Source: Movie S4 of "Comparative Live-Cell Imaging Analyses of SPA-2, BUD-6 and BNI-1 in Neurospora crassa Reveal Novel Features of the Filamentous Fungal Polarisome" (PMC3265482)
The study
The authors tag three proteins, SPA-2, BUD-6 and BNI-1, whose yeast counterparts belong to the polarisome, a complex involved in polarized growth. They film where each one sits at different stages of the fungus's development, and also examine deletion mutants.

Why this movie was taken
It follows BUD-6 in a mature vegetative hypha during tip growth. The strain expresses BUD-6-GFP from the ccg-1 promoter, in addition to the native gene (probably strain NECL46-9). The membrane dye FM4-64 marks the plasma membrane, organelle membranes and the Spitzenkörper, a vesicle cluster at the hyphal tip; it does not stain the nuclear envelope. Four stacked panels show the same hypha: BUD-6-GFP (grey), FM4-64 (grey), phase contrast, and a merge (BUD-6-GFP green, FM4-64 red). Confocal microscopy; the printed clock runs from 00:00 to 06:29, apparently min:s, with about 9 s between frames. Scale bar probably 10 µm, as in the matching figure; the movie does not state it.

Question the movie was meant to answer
Where is BUD-6 in a growing hyphal tip, how does its distribution relate to the FM4-64 staining, and does it change over time?

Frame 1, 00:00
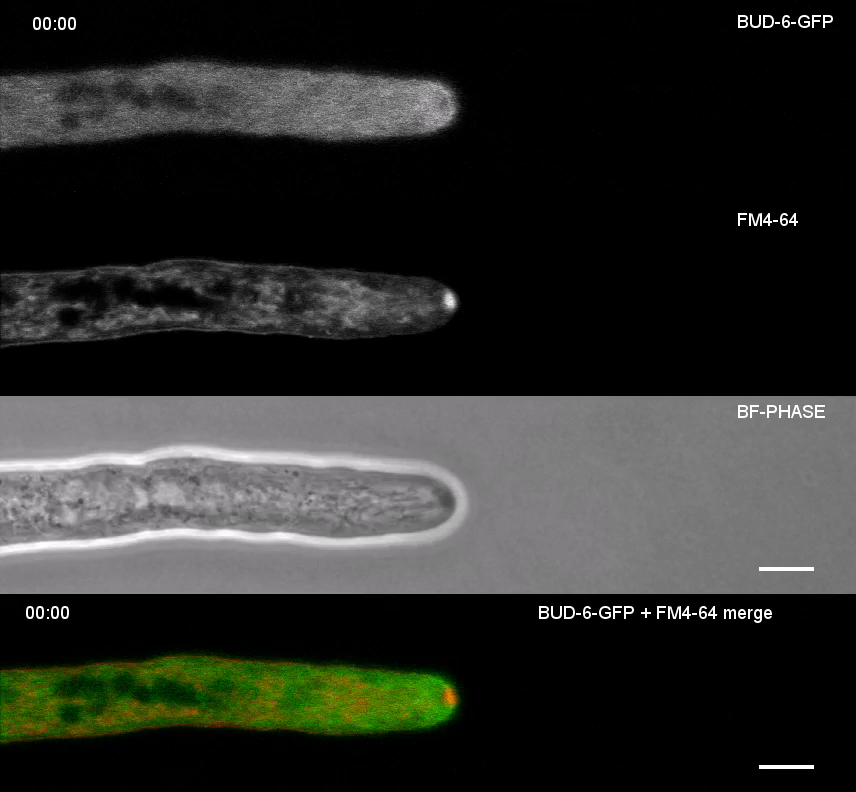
A *Neurospora* hypha grows only at its tip: motors carry secretory vesicles forward to the Spitzenkörper, which is thought to distribute them to the apical membrane, where they deliver membrane and wall-building enzymes. Actin nucleated near the apex helps organise this traffic. In yeast, Bud6 binds actin and helps the formin Bni1 nucleate filaments, so the movie asks whether BUD-6 occupies the vesicle cluster, the surrounding apical cortex or the cytoplasm at large, and whether that changes during growth.

The hypha looks organised for growth, with a tapered dome and a compact Spitzenkörper, strongly stained by FM4-64 and phase-dark, seated against the apex. Extension itself cannot be judged from one frame. BUD-6-GFP fills the cytoplasm, perhaps partly because the ccg-1 promoter adds protein to the native supply, but it is modestly enriched through the apical dome. This zone is broader than the Spitzenkörper, and a small dimmer patch inside the dome lies close to the vesicle cluster, suggesting that BUD-6 surrounds the vesicles rather than concentrating among them. Farther back, rounded compartments exclude both BUD-6-GFP and FM4-64; they are probably nuclei, whose envelope the dye does not stain, although unstained vacuoles are possible.

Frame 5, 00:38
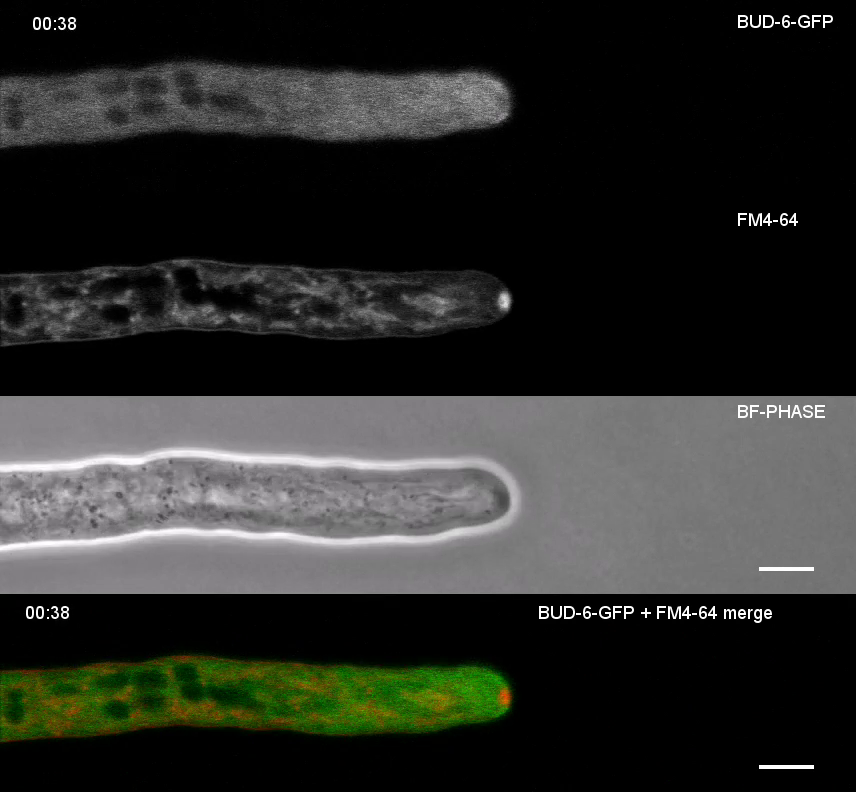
The hypha is elongating steadily by tip growth, gaining about 10 µm in 38 s if the bar is 10 µm, or roughly 15 µm/min. The subapical bulge stays put while the apex advances, so new surface is added at the tip and the older wall does not stretch visibly. The Spitzenkörper keeps pace against the apical membrane, as expected if vesicle supply there sustains extension.

BUD-6-GFP travels with the apex and is not left along the flanks, so apical cortical BUD-6 is probably renewed or repositioned as the membrane expands. Its apical enrichment varies, sharpening briefly into brighter patches along the front cortex and then softening again. This could be exchange with the cytoplasmic pool or a change of focal plane.

The rounded compartments, probably nuclei, move forward by nearly as much as the tip, consistent with bulk cytoplasmic flow, driven by turgor-related pressure gradients in other *Neurospora* work, that fills the new space.

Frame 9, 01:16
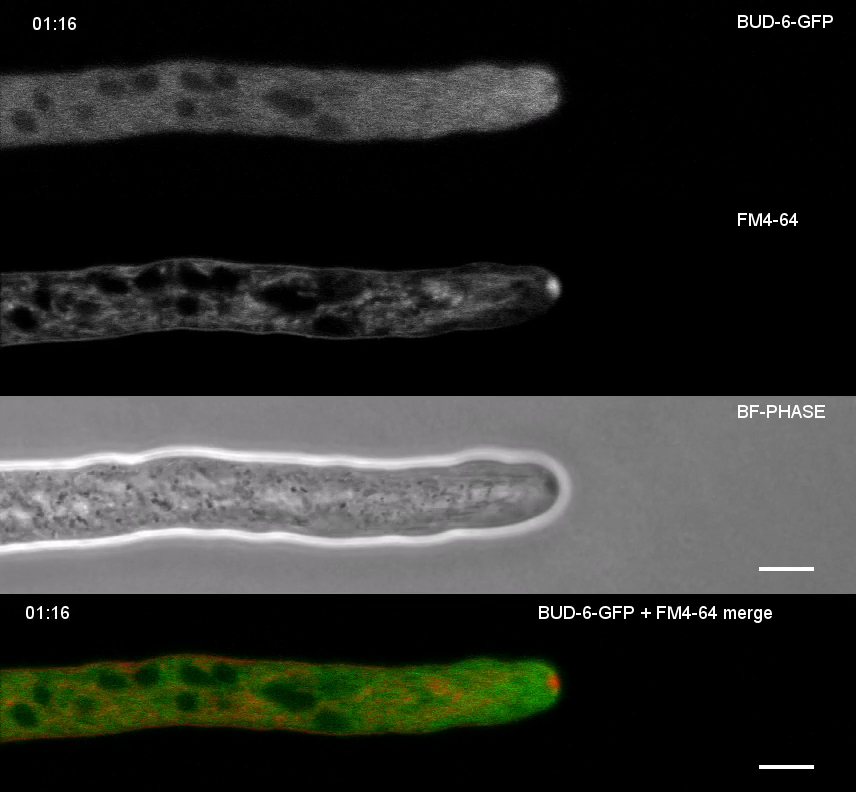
The hypha keeps extending at nearly the same rate, about 9 µm in 38 s if the bar is 10 µm, but it is now steering. The Spitzenkörper drifts from the tip's centre toward one flank while staying against the apical membrane. The dome skews the same way, bulging on that flank and tapering obliquely on the other. This fits the vesicle-supply idea, in which the side nearest the Spitzenkörper receives more membrane and wall-building enzymes and so sets the direction of growth. What displaced it is not visible; small shifts of this kind are common in growing *Neurospora* hyphae.

BUD-6 stays enriched at the advancing apex through this shift. It briefly sharpens into a thin cortical rim, then becomes more diffuse in the dome, without concentrating in the FM4-64-stained vesicle cluster. That supports a cortical, renewable pool surrounding the Spitzenkörper, though whether BUD-6 guides the turn or follows it cannot be told.

The elongated compartment among the probable nuclei advances about 11 µm, a little more than the tip, and a smaller compartment appears ahead of it. Cytoplasm therefore continues to fill the new space, and the foremost probable nuclei may be gaining slightly on the apex.

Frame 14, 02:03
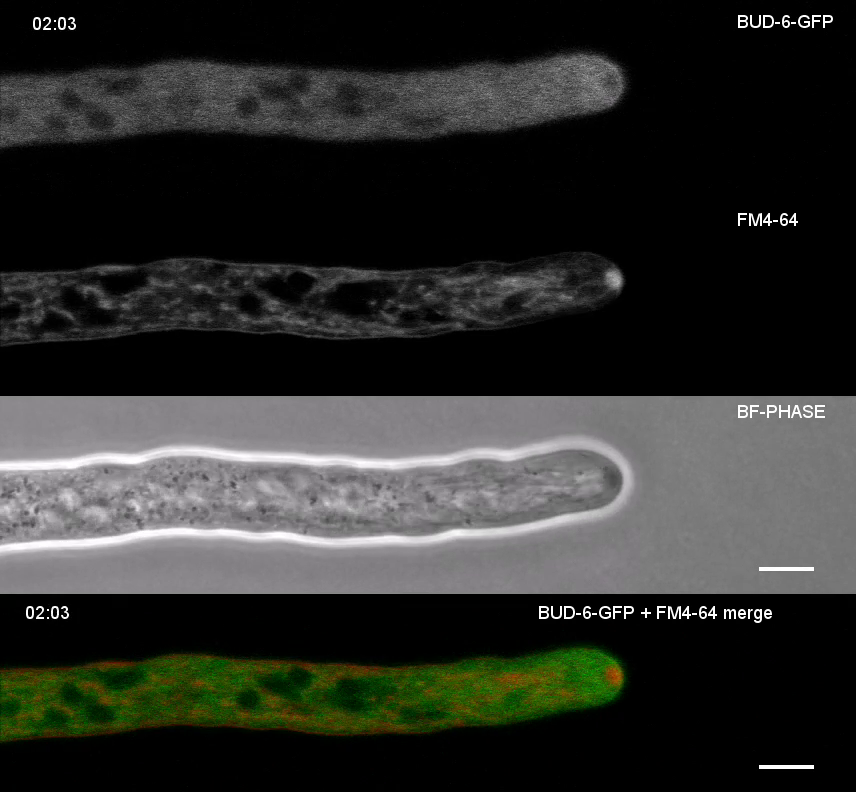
The hypha has completed its steering correction while extending at almost the same rate, about 11 µm in 47 s if the bar is 10 µm. The Spitzenkörper first stays near the favoured flank, then returns to the centre of the apex, and the skewed, narrow tip rounds into a more symmetrical dome. The new segment keeps its tilt because wall laid down during the excursion stays in place, so a brief shift in vesicle supply leaves a lasting bend.

BUD-6 collects in small bright patches at the apical cortex beside the Spitzenkörper, strongest midway through the interval. These then give way to a more even crescent around a dimmer core where FM4-64 marks the vesicle cluster. Their change within about 10 s suggests rapid redistribution of BUD-6, though slight focal shifts could contribute. The crescent strengthens the case that BUD-6 surrounds the vesicles.

Most probable nuclei move roughly 9-14 µm, in step with the tip, as expected of cytoplasmic flow. The foremost one moves about 17 µm along one flank and so closes on the apex. Bulk flow averages the speed of extension, so an organelle outrunning the tip near the wall is probably also helped by motors on microtubules, which are not labelled here.

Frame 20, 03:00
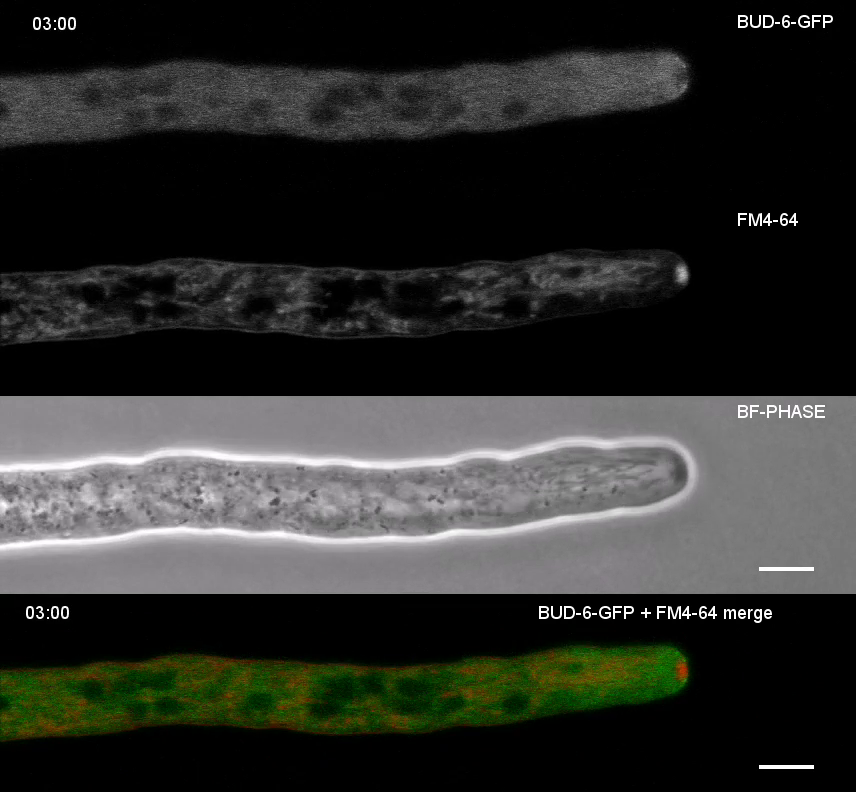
The hypha keeps elongating, but at a lower average rate, about 12 µm in 57 s if the bar is 10 µm, or 12-13 µm/min. Individual 9 s steps vary between about 1.3 and 2.4 µm, with no distinct pause. The tube also narrows, from about 11.5 to 9.5 µm just behind the dome. A thinner tube growing more slowly needs less new surface per minute, so on the vesicle-supply idea delivery to the apex has probably fallen. The FM4-64-stained Spitzenkörper is smaller and dimmer at 02:32 but soon recovers, and slight defocus of the tip around then may exaggerate this.

BUD-6 does not hold a steady cap. The patches beside the vesicle cluster weaken, no rim can be made out at 02:32, and a bright thin rim returns at 02:41. By 03:00 the signal lies mainly on either side of the Spitzenkörper, which stays relatively poor in BUD-6. The defocus may account for part of the gap. The cap's return in the same position suggests a cortical site that keeps re-collecting BUD-6, where actin nucleation could sit beside the exocytic site.

The foremost probable nucleus surges ahead until 02:32, then settles about 28-30 µm behind the tip and keeps pace with it. The main group behind advances as far as the apex.

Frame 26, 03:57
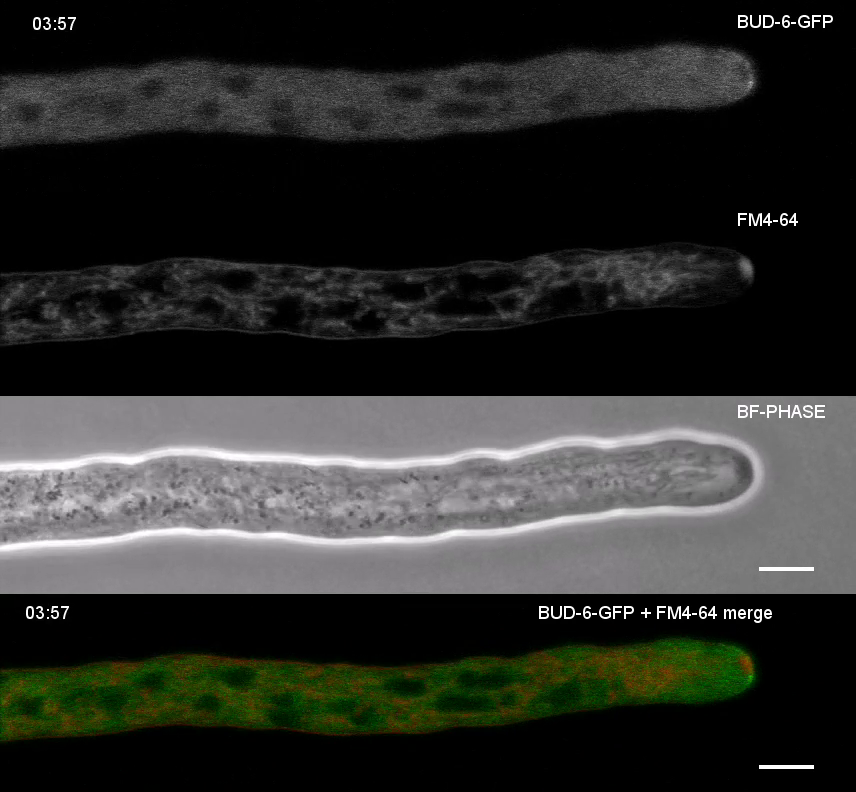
The hypha extends steadily, about 12 µm in 57 s if the bar is 10 µm, and bends back from its earlier tilt. It has settled near 12-13 µm/min, slower than at the start, with no pulses visible at this sampling. The Spitzenkörper first edges toward the flank opposite the one favoured earlier. The dome then skews that way, with the other shoulder sloping obliquely, and the new tube runs nearly level. The order of events again suggests that Spitzenkörper position sets the growth direction. By the end the cluster has moved back toward the flank favoured first, slightly flattened against the membrane but still compact and phase-dark. Its FM4-64 signal dropped by about a third in the first 10 s and stays low, while subapical membranes keep most of theirs. It therefore probably holds fewer stained vesicles or sits slightly off the optical plane.

BUD-6 stays cortical beside this cluster, but its brightest patches change sides. They first mark the shoulder away from the displaced Spitzenkörper. The rim then almost disappears at 03:38 although the vesicle cluster is intact, and a bright spot later marks the opposite side. That fits a mobile BUD-6 pool occupying cortex around the vesicles, though it does not show that BUD-6 steers growth.

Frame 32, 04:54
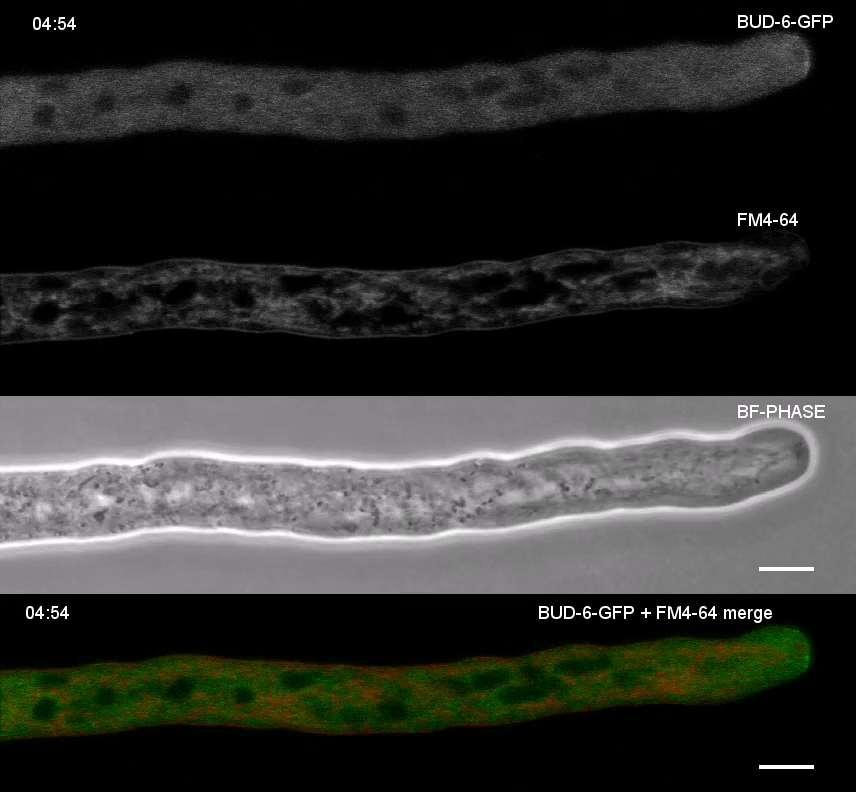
The hypha turns again, back toward the flank it favoured first, while extending about 10 µm in 57 s if the bar is 10 µm, a little slower than before. The Spitzenkörper tightens and shifts toward that flank. The dome then bulges on that side and slopes obliquely on the other. This repeated order further supports vesicle supply setting growth direction.

In the last 10 s the FM4-64-stained cluster fades almost completely, although small phase-dark granules remain near the apex. FM4-64 still outlines the apical membrane sharply and the tip is well focused in phase contrast. Dispersal or discharge of the cluster is therefore likelier than a shift out of the confocal plane. No abrupt growth arrest accompanies it.

BUD-6 spots first flank the vesicle cluster, mainly where it meets the cortex. At 04:45 the signal is broad in the dome with hardly any rim, while the cluster is still bright. At 04:54, as FM4-64 fades, a thin and fairly continuous BUD-6 rim lines the apex again. The cortical BUD-6 signal therefore does not simply mirror the stained vesicle mass.

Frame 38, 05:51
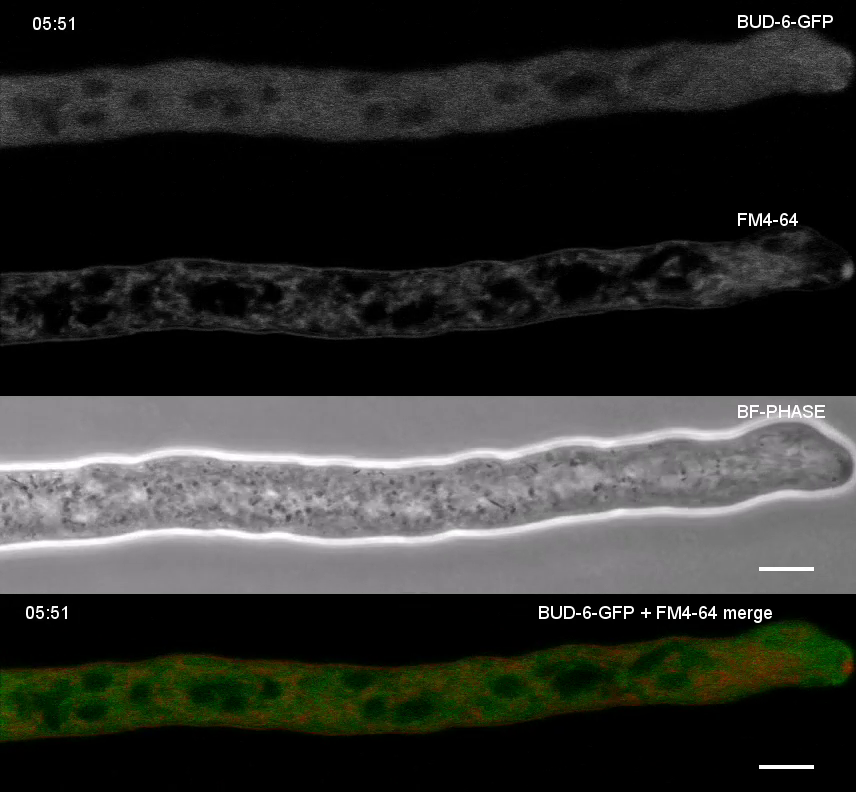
The hypha briefly loses its compact vesicle supply and then rebuilds it. Over the first 19 s FM4-64 shows almost no Spitzenkörper, though it still outlines the apical membrane. The tip advances only about 1.6 µm (if the bar is 10 µm), near 5 µm/min, and the dome broadens, as expected when vesicles fuse over a wider area. At 05:23 a cluster reappears, flattened against the apex and off-centre toward the flank opposite the last turn, and it becomes compact over the next 20 s. Extension recovers to roughly 10 µm/min, and a narrower tip emerges on that side, leaving the swelling behind as a fixed bulge. The slowing and widening, with the tip still in focus, support real dispersal. In other *Neurospora* work the Spitzenkörper also disappears before a tip splits (PMC6613077); here a single tip resumes.

Cortical BUD-6 weakens during the gap and has no distinct rim by 05:13. It returns at 05:23 as the brightest and most complete apical crescent so far, in the same frame as the cluster and directly over it. It finally appears as small patches beside the re-formed Spitzenkörper. The shared return suggests that both are rebuilt at one cortical site. The rim has also faded while the cluster was bright, so this single event does not show dependence, and which leads is unresolved at 9 s sampling.

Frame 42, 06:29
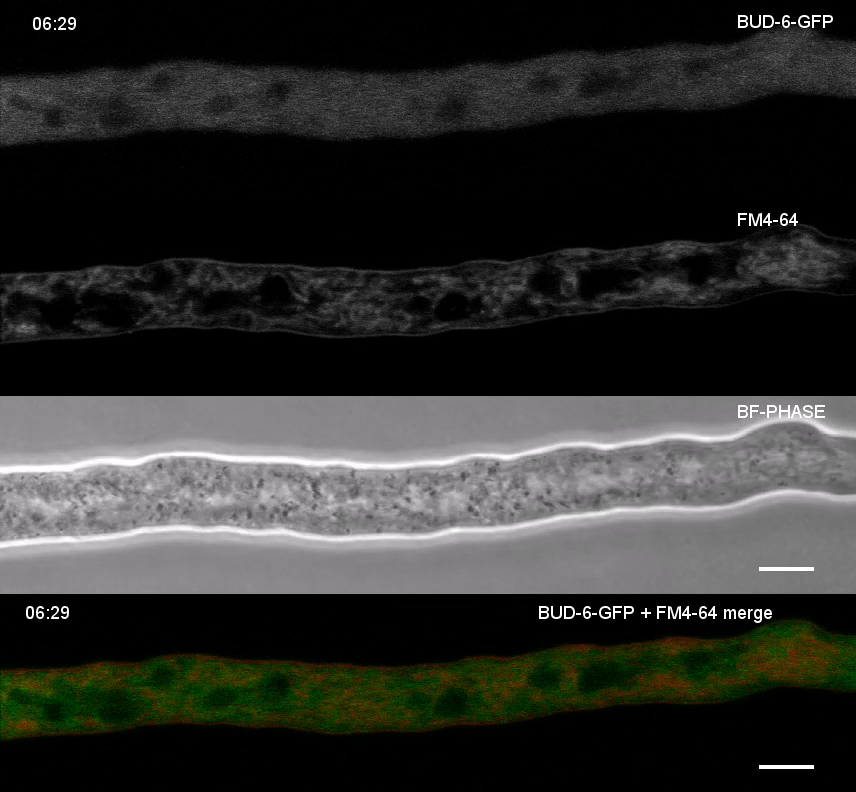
The hypha grows out of the field, so the closing seconds show what the apex leaves behind. The tip meets the edge at 05:51 and has passed beyond it by 06:01, so neither the Spitzenkörper's final state nor apical BUD-6 can be followed further. The brighter BUD-6 zone behind the apex also slides out of view.

The bulge formed during the gap in vesicle supply keeps its shape while a narrower tube continues ahead, as expected if its wall has already set. BUD-6 forms no rim along the bulge or the new flanks and stays diffuse in the cytoplasm, while FM4-64 still outlines the plasma membrane. This supports the idea that cortical BUD-6 travels with the apex and is lost, or recycled, from older membrane.

The FM4-64-rich membrane zone behind the tip moves into the bulge and new tube. The compartments excluding both markers follow by about 5-9 µm if the bar is 10 µm, the foremost moving farthest. This brackets the roughly 6 µm expected if the recently slowed extension continued. The largest voids seem big for single nuclei, so clustered nuclei or vacuoles remain possible.

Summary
The hypha elongates by adding membrane and wall only at its apex, apparently fed by the Spitzenkörper, while cytoplasm and probable nuclei move forward behind it. The tip advances about 64 µm by 04:54 if the bar is 10 µm, slowing from about 15 to 10-11 µm/min. Older flanks keep their bends, so they record earlier growth directions. The Spitzenkörper shifts toward one flank by 01:16, recentres by 02:03, and moves to the opposite side and back between 03:00 and 04:54; the dome skews accordingly. At 04:54 FM4-64 staining of the cluster nearly disappears. Extension falls to about 5 µm/min and the dome swells until a cluster re-forms off-centre at 05:23 and a narrower tube emerges at about 10 µm/min. The tip meets the field edge at 05:51, and the swelling remains as a fixed bulge at 06:29. Throughout, BUD-6-GFP fills the cytoplasm. Its small apical cortical pool travels with the growing tip and is not left on older flanks.

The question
BUD-6 occupies the apical cortex as an intermittent cap around the Spitzenkörper, over a large cytoplasmic pool. It does not concentrate in the FM4-64-stained core, where its signal is usually about a fifth lower than beside it. A review of *Neurospora* describes BUD-6 on the apical membrane excluding the very tip (PMC5133687); here the rim does cross the tip at times (00:47, 03:19, 05:23). The movie answers location and relation to FM4-64 fairly clearly, and change over time partly. The cap alternates between diffuse dome, patches and thin rim within 10-20 s. The rim nearly vanishes at 02:32, 03:38 and 04:45 while the cluster is present, is visible at 04:54 without it, fades by 05:13 and is strongest at 05:23 as the cluster re-forms. By 06:29 the flanks lack it. Limits are a single optical plane, small focus changes that account for part of the rim's variation, 9 s sampling, overall dimming that is probably bleaching, and extra BUD-6 from ccg-1, which may inflate the cytoplasmic pool.

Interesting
First, Spitzenkörper loss coincides with slowing and swelling, then a narrower tube. Vesicles may fuse over a wider area when unfocused; in *Botrytis*, hyphae with rounder vesicle clusters also elongate faster (PMC12704382). The tip stays in focus, so I am fairly confident of the association but not of its cause; light stress is possible. Lower light doses, z-stacks and a tagged chitin synthase would test it.

Second, the BUD-6 rim and the FM4-64-stained cluster do not rise and fall together, yet both return in the same frame at 05:23. BUD-6 may be anchored to the cortex or to actin, with vesicles only partly maintaining it. Confidence is low, given one gap and some focal drift. Fast z-stacks with Lifeact, photobleaching recovery, and BUD-6 imaging in a *bni-1* mutant or after brief actin disruption would help.

Third, the foremost compartment excluding both markers starts about 40-45 µm behind the tip, closes to about 28-30 µm by 02:32 by outrunning it, then mostly stays about 28-35 µm back. Bulk flow alone should not bring an organelle near the wall closer to the tip, so motors or organelle crowding may help set this zone. I am fairly sure of the spacing, less of the compartments' identity; a histone H1 tag with a vacuole marker, and microtubule disruption, would test both.

